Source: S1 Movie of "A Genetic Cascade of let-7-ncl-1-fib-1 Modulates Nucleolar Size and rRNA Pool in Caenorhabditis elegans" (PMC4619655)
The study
The authors ask how the size of the nucleolus is controlled in the worm Caenorhabditis elegans. They compare wild-type worms with ncl-1 mutants and follow the nucleolar protein FIB-1 (fibrillarin) using a FIB-1::GFP fusion.

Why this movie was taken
It is the transmitted-light view of an embryo of strain cguIs1, which carries an integrated FIB-1::GFP transgene (fib-1 promoter and fib-1 3' UTR) in the wild-type (N2) background. Separate movies show GFP fluorescence and its pseudo-colour version. This one is a single grey-scale phase contrast panel, so grey levels show cell and embryo structure, not GFP. Embryos were on a chambered coverglass, filmed with an inverted microscope and a 25x water immersion objective. The methods give recording every 30 s; whether each movie frame is one such step is not stated. The exact stages and total duration are not given. No clock or scale bar is seen in the frames supplied (first and last).

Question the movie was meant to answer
What does the embryo look like over the recording, as a reference for measuring FIB-1::GFP during early development?

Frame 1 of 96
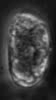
The system is a C. elegans embryo developing inside its eggshell, which confines it while maternally supplied yolk and other stores sustain the early divisions. Each nucleus will eventually build nucleoli around its ribosomal DNA, where RNA polymerase I makes pre-rRNA and fibrillarin (FIB-1), guided by small RNAs, methylates it on the way to ribosomes. In wild-type embryos in other work, recognisable nucleoli first appear at the 6- to 8-cell stage, when embryonic transcription begins; in ncl-1 mutants they appear already at the 2-cell stage (PMC3388055). This embryo, with wild-type ncl-1, is therefore the normal baseline for FIB-1::GFP. The transmitted-light view reports the anatomy behind that signal, not fibrillarin itself.

The embryo is probably still in its first cleavages. Its interior is coarse, with one dark, granular zone through much of its length, partly crossed by a dark band from one flank, and there is no head, tail or body outline. The band could be a contact between two large blastomeres or a furrow, but the cells cannot be counted. Denser material lines the cortex, and narrow spaces separate it from the shell along one flank and at the broad end. Nuclei and nucleoli are not resolved, and which end is anterior is uncertain.

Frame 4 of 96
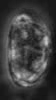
The embryo is reorganising its large early cells, most likely as part of a cleavage division. A border first appears from one flank toward mid-embryo beside a rounded, paler body. The tissue then draws back from the narrow end, leaving a dark space under the shell, and a step later bulges into that end again as a small peak. By now a transverse border crosses the middle of the embryo and a second border meets it, as expected where large blastomeres touch. The shell keeps its outline throughout.

In C. elegans generally, cortical actomyosin stiffens and rounds a blastomere as it enters mitosis, then pinches it in two, and the daughters spread against each other again. That sequence would explain the brief withdrawal and refilling at the narrow end, although chromosomes, spindle and furrow are not visible and a focus change could add to it. For FIB-1::GFP, cells this early would normally hold fibrillarin only in small nuclear dots (PMC3388055).

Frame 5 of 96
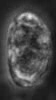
The embryo now looks divided into a few large blastomeres pressed together. A transverse border lies across the middle, and a second border runs from it toward the narrow end, separating two dark cell bodies there from a larger one toward the broad end. Three cells are suggested in this view, and a fourth could lie above or below it. At the broad end, separate patches give way to a continuous curved band along the cell surface.

The narrow end has filled again: the small peak of the previous step is now a broad, rounded cap with a bright compact spot inside it. The spot might be a polar body, which in C. elegans usually sits at the anterior pole, but that identity is a guess. Daughters spreading against one another after cytokinesis, under cortical tension and adhesion, would explain the cap and the new contacts. The division itself is not seen.

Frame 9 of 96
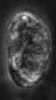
The embryo holds its few-cell arrangement while the large blastomeres slide against one another. The transverse border and the one meeting it stay visible for several steps. The border then tilts, and by the last step it runs obliquely from mid-embryo to one flank, so the cell contacts are shifting. The bright spot inside the narrow-end cap persists, as a polar body would, though it could also be a granule.

At the broad end, the curved band lies deeper in the shell and shifts toward one flank, and the space in the opposite corner widens before the band breaks into coarser patches. In C. elegans generally, four cells inside the shell settle into a diamond, set by spindle direction, shell shape and the attraction between adhering cells (PMC5769634). Repacking toward such an arrangement would fit this slow, traceable drift, but the exact cell number cannot be established from one plane. No nucleolus can be assessed.

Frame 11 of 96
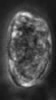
The embryo probably goes through another round of cleavage. The oblique border between large cells is lost in the first step, and the compartments it separated give way to more evenly textured tissue. At the same time tissue at the broad end advances to the shell, narrowing the corner space. In the next step an indentation sharpens beside the narrow end, as would happen where two rounded cells meet under the shell. A bright spot remains inside the cap, and a pair of bright patches on one flank holds its place, so the shell contents have not turned over as a whole.

Division, with cells rounding and repacking under cortical actomyosin tension, would explain the loss of all the old contacts within a step better than sliding alone; a focus change could contribute. No furrow or completed division is resolved. In other work distinct fibrillarin-labelled nucleoli first form at the 6- to 8-cell stage (PMC3388055), so this may be near the time when nucleoli become possible.

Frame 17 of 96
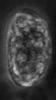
The embryo continues to repack its cells slowly, followed by a larger change at the narrow end. Elongated structures along one flank become distinct and then hold nearly the same place, while the notch beside the narrow end softens.

A transverse dark boundary sharpens across mid-embryo, shortens toward one flank in the next frame and is lost by the current one. It most likely marks a contact between large cells or cell groups, briefly in focus; its loss could mean that the cells on either side have moved or divided. In the final step tissue at the narrow end draws away from one shoulder of the shell, the bright spot that lay under the tip is no longer distinct, and a rounded, outlined mass replaces the cap. Cells rounding for division, with cortical actomyosin pulling them off the shell, would explain this abrupt phase; a shift in focus is the main alternative. No nucleus can be identified confidently, and the cells cannot be counted.

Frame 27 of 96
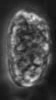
The embryo shows a few rather large cells meeting at its centre and then probably divides again. During the slow phase, the outlined mass at the narrow end draws into a peak beside a deepening notch, and dark clefts converge near mid-embryo between several broad, rounded cell bodies. Such a junction is what blastomeres look like when they press together.

The arrangement then changes throughout in one step. The central junction disappears, the notch beside the peak fills with dense, granular tissue, and the interior becomes finer-grained, its grain about a quarter smaller than before. An oblique cleft opens near the broad end and lengthens between coarse, rounded masses. Along one flank, superficial cells form a nearly continuous rim set off from the shell. A division round, with daughters rounding and then re-spreading, would explain the sudden change and the finer grain, although a new focal plane could also alter texture. No furrow or chromosome is visible, so the number of cells remains open.

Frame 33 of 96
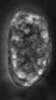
The embryo keeps repacking its cells gradually, and its surface now looks like separate cells rather than a continuous rim. The oblique cleft near the broad end fades within the first two steps, so it was a passing contact or focal view. The rounded mass bordering it persists, becoming smaller and more compact over several frames, then gives way to two adjacent patches beside the flank. A cell rounding and dividing could produce that sequence, but so could one cell leaving focus as neighbours enter it; no chromosomes or cleavage furrow are visible.

Along the other flank the rim breaks into discrete patches, as expected of individual blastomeres at the surface. At the broad end, tissue pulls into a straight, oblique edge away from one corner, and later a gap opens between the rim and inner tissue. Cortical actomyosin tension and changing adhesion could drive this. The slow, traceable changes fit cells shifting against one another between divisions.

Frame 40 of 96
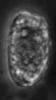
The embryo's cells keep repacking, and tissue is now separating from the shell at one shoulder of the narrow end. After several frames of slow change, a dark gap opens there and lengthens over the last three frames, while the tissue behind it gathers into a cap bounded by a curved border. Rounding or contraction of superficial cells by cortical actomyosin is a probable cause. At the broad end, tissue spreads partly into the corner space.

Beneath the cap, a compact round body persists; it enlarges and sharpens, fades, then becomes distinct again without clearly dividing. It could be a nucleus or a small rounded cell, with focus explaining its fading; programmed cell death in C. elegans generally begins much later than cleavage. An interior patch appears only briefly. The paired patches I considered possible daughters do not persist as two separate cells, weakening the division reading. Nucleoli are not resolved.

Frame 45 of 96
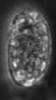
The embryo repacks slowly, then its visible anatomy changes almost throughout in a single step. During the slow phase, cells at the broad end draw into two oblique bands meeting at a point on the shell, leaving a corner space; cortical tension and adhesion between superficial cells could shape such edges. A faint ring-like outline becomes visible just inside them, possibly a cell or nucleus. The round body under the narrow-end cap persists for several frames, then fades without dividing.

In the last step, the point is lost and several rounded masses fill the broad end, including part of the corner. They span roughly an eighth of the embryo's length, a size compatible with individual cells of a cleaving embryo. The narrow end also loses its peaked contour. Many cells rounding together in another division round is the most likely biological cause, because in C. elegans generally the cells of the largest lineage (AB) divide nearly together. A shift in focus could produce part of the change, since the outer outline becomes smoother too. No furrow is resolved.

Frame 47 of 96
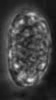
The embryo keeps changing after the abrupt step, though less and less, while cells at the broad end tighten and draw inward. The paired bright structures on opposite flanks stay close to their places, as do the narrow-end cap and the dark space at its shoulder, so the contents of the shell have not rotated as a whole. A rounded body is again visible beneath the cap without evident division, so its earlier fading was probably a focus effect rather than loss of a cell or nucleus.

At the broad end, the rounded masses lose their separate outlines within one step, then a single compact, oblique mass remains while the fluid-like space between it and the shell widens. Daughters flattening against each other after a division would merge in this way, as would cortical contraction with stronger adhesion, or a shift in focal depth. A small interior ring appears only in the last frame, too briefly to call a nucleus. The interior grain is finer than single cells should be at this stage, so it probably reflects yolk granules and optics as much as cell borders.

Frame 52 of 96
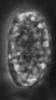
The embryo's superficial cells are regrouping around a granular interior, and tissue closes much of the gap at the narrow end's shoulder. The patch beside that gap joins the cap over several frames, then spreads along the shell as a thicker, nearly continuous band. Cells spreading as contacts strengthen, with cortical actomyosin adjusting their tension, would explain this, although tissue entering focus could add to it.

On the opposite shoulder, paired elongated structures give way to one compact, rounded body that persists. This could be a cell rounding up, perhaps before division, but neither chromosomes nor a furrow can be seen. More rounded bodies line both flanks by the end, fitting an outer layer of cells. The broad-end corner space remains.

The interior ring in my last note was less fleeting than I thought: a similar rounded outline lasts several frames before fading, making a nucleus or small cell possible. No nucleolus is visible in this view, but in the paired GFP movie of this embryo the first faint FIB-1 spots emerge from an even glow at about this time, so the transgene is now making enough protein to mark nuclei.

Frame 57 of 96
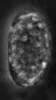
The embryo's outer cells appear to flatten against the shell while its inner cells keep rearranging slowly. The thick narrow-end cap thins gradually into a layer along the shell, and a compact body beneath it gives way to an elongated one. A thin, oblique layer also sharpens along one side of the broad end. Spreading superficial cells under actomyosin tension could produce both, though they might also be different focal sections. The narrow-end shoulder gap partly reopens, so the closure I described earlier was not lasting.

The rounded body on the opposite shoulder narrows, elongates and rounds again without splitting, which weakens the idea that it was preparing to divide. Deeper inside, a faint body becomes compact and strongly refractile, then broader and ring-like within two frames, as a sphere crossing focus would. In the paired GFP movie, FIB-1 spots gain contrast steadily over the same frames. Nucleoli are therefore probably growing in interphase nuclei, which fits the calm anatomy here: most cells seem to be between divisions.

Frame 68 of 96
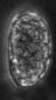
The embryo passes from slow repacking into what is probably a near-synchronous division round. At first the surface cells gather into coarse patches, the oblique broad-end layer thickens and breaks up, and a compact body emerges and persists on the flank opposite the long-lasting one. Then, over the last few steps, the anatomy changes faster: the narrow-end shoulder gap fills, a short-lived oblique cleft separates two broad-end masses, and the long-lasting flank body gives way to thin patches.

By the last step the inner mass has a smoother contour, with a narrow dark space and flattened patches between it and the shell. Cells rounding up together and pulling on their neighbours could smooth the surface in this way, and a deeper focal plane could sharpen the double contour. The paired GFP movie supports division: FIB-1 spots reach their greatest contrast near the middle of this interval, then lose over half of it in about five frames and spread into an even glow while total GFP keeps rising. Nucleoli are known to release fibrillarin as cells enter mitosis. Individual divisions cannot be seen here.

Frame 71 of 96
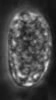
The embryo changes almost throughout in one step and then settles, most likely as cells finish a shared round of division and press together again. A compact patch at the end with the long-lasting corner space lengthens over two steps into a smooth crescent around the inner cells, while thin, flattened structures occupy much of the space between it and the shell. Cells flattening and sliding along adhesive contacts under cortical actomyosin tension could build such layers.

Across from the crescent, an elongated band shortens into a compact oblong body with a dark surround; this could be a cell rounding up, though no division is visible. At the opposite end, the smooth inner contour breaks up and rounded masses reach the shell, so it was not a lasting layer. The patch at the shell's tip persists, which argues against rolling of the whole embryo. In the paired GFP movie, FIB-1 begins to gather into spots again over these steps, as nucleoli do when they re-form after mitosis. Nucleoli are not resolved in this view.

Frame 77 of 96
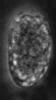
The embryo's outer cells keep regrouping around a granular interior while its nucleoli rebuild. The crescent at the corner-space end broadens, becomes patchy, then regains a curved form, while the thin structures outside it disappear and a dark, probably fluid-filled space opens against the shell. Cortical actomyosin tension pulling adherent cells inward could do this, though the thin layers may simply have left focus. The oblong body opposite drifts toward the shell's tip and joins a cluster there without visibly dividing, so the rounding I suggested need not have been mitotic.

Along the neighbouring flank, two compact bodies sharpen and persist, as small superficial cells might. On the other flank, a dark cleft appears beside a rounded mass and is gone by the last step, when the opposite end also acquires a scalloped edge. That late change could be surface cells rounding or a focus shift. A pale, round interior body in the last two frames could be a nucleus or small cell. No nucleolus is resolved here, but in the paired GFP movie FIB-1 spots regain most of their contrast over these frames, as expected when nuclei leave mitosis and resume rRNA synthesis.

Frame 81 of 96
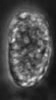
The embryo shifts from slow repacking at its surface to a fast change in the view of its interior. At first, elongated bodies beneath the scalloped end sharpen and the tissue along both flanks forms more continuous bands, as adherent superficial cells flattening side by side might. Over the next two steps, a dark border opens across mid-embryo and becomes oblique, curved and rounded bodies emerge around it, and a single compact body replaces the notched edge at the shell's tip. The crescent beside the corner space breaks up, and the two compact flank bodies give way to coarser masses.

Patches at the opposite tip and the adjoining flank stay nearly in place, so the whole embryo has not rolled. In the paired GFP movie, FIB-1 spots stay sharp and most keep their places across these steps. A new division wave is therefore unlikely; a modest shift of cells or of focal depth fits better. The pale interior body faded within a step, weakening my nucleus reading; the ring-like one now visible is a new candidate, but its nucleolus is unresolved.

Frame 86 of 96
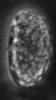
The embryo's tissue is drawing away from the shell along one flank, while the borders that had just opened inside it disappear. The cells bordering that flank first appear as separate masses, then line up into a straighter, nearly continuous band. The dark, probably fluid-filled space outside the band extends from the corner space toward the other end, with a few thin bodies still bridging it. Adherent surface cells under actomyosin tension could straighten their shared edge in this way.

Inside, the dark mid-embryo border and a curled structure beside it are clear for a step, then give way to fine, even texture. The compact body at the opposite tip persists before fading with them. In the paired GFP movie, the pattern of FIB-1 spots also changes in the last steps while the spots stay sharp. A slight turn of the embryo, or a new focal depth, would swap one set of nuclei for another in this way. The earlier rapid phase is therefore weak evidence for cells moving on their own. The ring-like body faded within a step, so I would no longer treat it as a nucleus candidate.

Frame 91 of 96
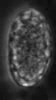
The embryo's superficial cells are regrouping at the end opposite the corner space, while those around that space largely hold their arrangement. At the changing end, fine-textured tissue gathers over several steps into a cap of distinct masses, and a narrow cleft then separates two of them at the shell's tip. Cortical tension rounding adherent cells could do this, as could a shift in focal depth; division is not shown.

Along the flank with the space, the straightened band breaks up near the cap and some tissue reaches back toward the shell, so that layer was only partly stable. Its lower stretch persists as a row of compact bodies. Near the cap, a ring with a central spot stays sharp for two frames, then disappears. At roughly a fourteenth of the embryo's length, it could be a nucleus with a nucleolus or a small rounded cell, but a defocused sphere looks similar. A refractile body on the opposite shoulder persists, brightens and fades, without evidence of cell death. Whole-body rolling remains unlikely.

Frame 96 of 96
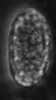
The embryo ends the recording with its tissue drawn away from the shell along much of both flanks, while a surface layer of cells surrounds a many-celled interior. On the flank with the long-lasting space, separate bodies realign within a step or two into a band, and the gap beside them reaches the far end. The break-up I described there was therefore temporary. Across from it, a cleft opens between the tissue and a thin strip near the shell. Adherent superficial cells pulled taut by cortical actomyosin could produce both edges, though focus probably contributes.

At the corner-space end, a nested crescent lasts one frame, then a rounded mass appears inside the tip patch and persists without visibly dividing. Deeper, near the opposite end, a small patch becomes a larger granular mass, perhaps a cell group. The ring with a central spot does not return, so its nucleus reading stays unsupported. In the paired GFP movie, FIB-1 spots are blurring into a more even glow as the recording stops, so another division round has probably begun. The embryo is still an ovoid with no comma shape, well before muscle-driven movement.

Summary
A C. elegans embryo cleaves and repacks its cells inside a fixed eggshell, using maternal stores, cortical actomyosin and adhesion. Its cycling cells dissolve nucleoli at mitosis and rebuild them as rRNA synthesis resumes; NCL-1 limits nucleolar growth.

In frames 1–9 a few large blastomeres are outlined by borders meeting near mid-embryo. Those borders vanish around frames 10–11, probably with another cleavage. Larger cells again meet at a central junction in frames 21–23, then the view changes abruptly and the interior becomes finer from frame 25. Further abrupt changes come at frames 45 and 69, between calmer phases of surface repacking. The paired GFP movie of this embryo explains the later ones. FIB-1 spots emerge around frames 49–53, peak near frame 63, disperse by frame 68, re-form by about frame 80 and blur again by frame 96. The change at frame 69 is therefore probably a division round; those at frames 25 and 45 may be too. No comma shape or elongated body appears. At 30 s per frame the recording would last about 48 min, but the two dispersals would then be only about 14 min apart, which seems too short for cells at this stage, so the true interval is probably longer.

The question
The movie answers the question partly. It gives outline, orientation and general condition: the embryo stays intact and progresses from a few large blastomeres to many smaller cells, without reaching body elongation. This is a usable reference for telling cleavage from tissue or focus shifts that could affect GFP measurements. It does not resolve individual divisions, nuclei or nucleoli, and it cannot give an exact cell number. By itself it says nothing about FIB-1::GFP levels or nucleolar size. The GFP movie shows that spot brightness varies with the cell cycle, so nucleolar size should be compared between divisions.

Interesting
1. FIB-1::GFP spots become visible only around frames 49–53, well after the few-cell frames. In fixed wild-type embryos, fibrillarin-labelled nucleoli appear at the 6- to 8-cell stage (PMC3388055). The delay may mean that this transgene is made mainly by the embryo itself rather than supplied by the mother. Confidence is moderate. Filming a FIB-1 tag at the native locus beside it, with a histone marker, would test this.

2. The change throughout the anatomy at frame 69 coincides with dispersal of FIB-1 spots across the whole embryo (frames 64–68), while the transmitted view loses no fine detail. Near-synchronous mitosis is likely, and defocus alone is unlikely. Confidence is moderate to high for the dispersal, moderate for the cause. A histone reporter with lineage tracing would show which cells divide, and would time the earlier jumps at frames 25 and 45.

3. The end opposite the corner space changes from a blunt, angled edge (frame 17) to a rounded one (frame 71) while the other end stays in place. Smaller cells may pack more fully into the free space. Its further advance after about frame 85 partly reflects a shift of the whole embryo, whose other end moves the same way. Confidence is moderate for the shape change, low for the cause. Membrane-labelled z-stacks, with and without reduced non-muscle myosin (NMY-2), could test this.

